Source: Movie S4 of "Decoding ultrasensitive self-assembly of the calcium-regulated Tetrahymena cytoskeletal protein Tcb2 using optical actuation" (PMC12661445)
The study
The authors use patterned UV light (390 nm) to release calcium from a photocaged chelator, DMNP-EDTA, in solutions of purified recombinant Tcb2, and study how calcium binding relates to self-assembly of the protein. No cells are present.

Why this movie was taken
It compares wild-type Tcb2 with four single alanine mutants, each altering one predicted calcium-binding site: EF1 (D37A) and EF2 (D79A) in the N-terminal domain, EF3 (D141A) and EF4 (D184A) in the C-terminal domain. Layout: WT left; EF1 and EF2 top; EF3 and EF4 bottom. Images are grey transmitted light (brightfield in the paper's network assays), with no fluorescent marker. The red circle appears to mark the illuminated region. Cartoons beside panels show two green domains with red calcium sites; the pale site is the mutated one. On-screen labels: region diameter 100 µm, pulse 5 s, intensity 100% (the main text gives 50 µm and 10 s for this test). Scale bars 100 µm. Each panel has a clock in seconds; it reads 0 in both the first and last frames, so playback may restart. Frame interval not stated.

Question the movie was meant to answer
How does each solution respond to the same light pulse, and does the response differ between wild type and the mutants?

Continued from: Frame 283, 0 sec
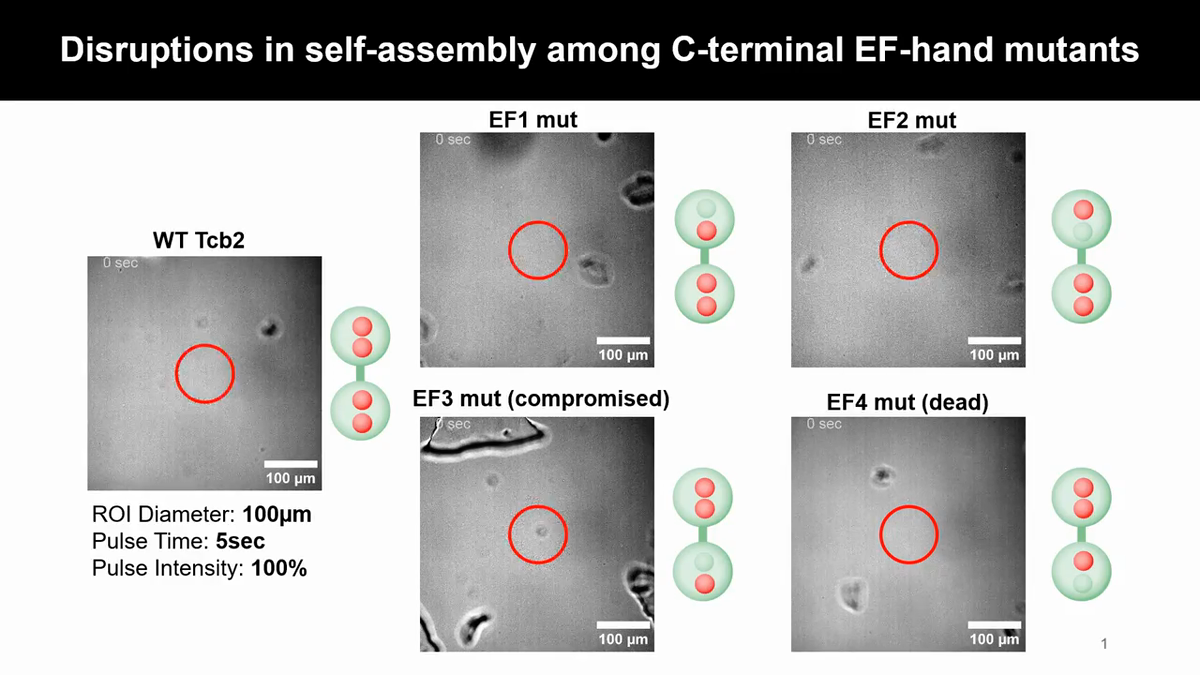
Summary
Tcb2 is a calcium-binding protein that joins into networks when calcium rises; purified protein does this here without cells or motors. UV breaks DMNP-EDTA, and the freed calcium probably fills EF-hands and exposes joining surfaces.

All five solutions began clear and received light from just before the 1 s mark until about 5 s. Grains appeared a little over a second into the light in wild type, EF1 and EF2, and a few tenths of a second later in EF3. By the end of the pulse wild type, EF1 and EF2 had dense granular networks just over 200 µm wide, twice the lit width. EF3 built a fainter one, nearly as wide, and EF4 none. All edges advanced fastest during the pulse and then slowed, as expected if calcium diffuses outward while being diluted and captured. After the light, wild type reached about 245 µm, EF1 and EF2 about 255–260 µm and EF3 about 235 µm by 12 s. Growth had nearly stopped by 18 s. From about 12 s all four networks thinned within nearly fixed outlines: by 35 s wild type darkened the fluid about a third less, EF1 and EF2 about a quarter less, and EF3 about half as much as at 12 s. The final zero is a playback restart, so complete disassembly was not tested.

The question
The responses clearly differ. EF1 and EF2 assemble well, about as densely as wild type or slightly less so in EF2, and somewhat more widely; EF3 assembles fainter, finer material that fades faster; EF4 forms nothing visible beyond a slight smooth shade inside the circle that soon fades. The 5 s frames, once the light is off, show this best. The 18 s frame argues against EF3 or EF4 being merely a few seconds late, and the zero frames before the pulse show that the networks are new.

The movie answers the visible comparison clearly but the mechanism only partly. It supports C-terminal sites, especially EF4, mattering most. It shows one field per protein and measures neither calcium binding, folding, protein concentration nor calcium release, and small EF4 oligomers would be invisible.

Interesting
EF1 and EF2 networks spread wider than wild type by 12–18 s. A weakened N-terminal site may capture less calcium, letting it travel farther. I am fairly sure of the difference here, but unsure of the cause. Replicates with matched protein and a calcium dye could test it, as could an EF1/EF2 double mutant.

EF3's network reaches nearly as far as wild type's, but is much fainter and loses about half its darkness by 35 s, against a third in wild type. Losing this site may limit how much protein joins and how long it stays joined, more than where joining is triggered. I am fairly sure of the faster fading, but only moderately sure of its meaning, because brightfield darkness is not protein mass. Labelled Tcb2 and calcium titrations would help.

Wild type and EF3 fade from the rim inward while the grains show no inward flow, so this looks like slow dissolution, not contraction. In other work Tcb2 networks also dissolve slowly once calcium is recaptured after the light (PMC13035854). Here calcium escaping outward, or calcium-free chelator coming in, could explain the order. The wild-type network also drifted by about 4 µm as one piece while a nearby older body stayed put, which suggests a linked gel that is not firmly stuck down. I am moderately sure of this. A longer recording, photobleaching recovery and added chelator could test it.

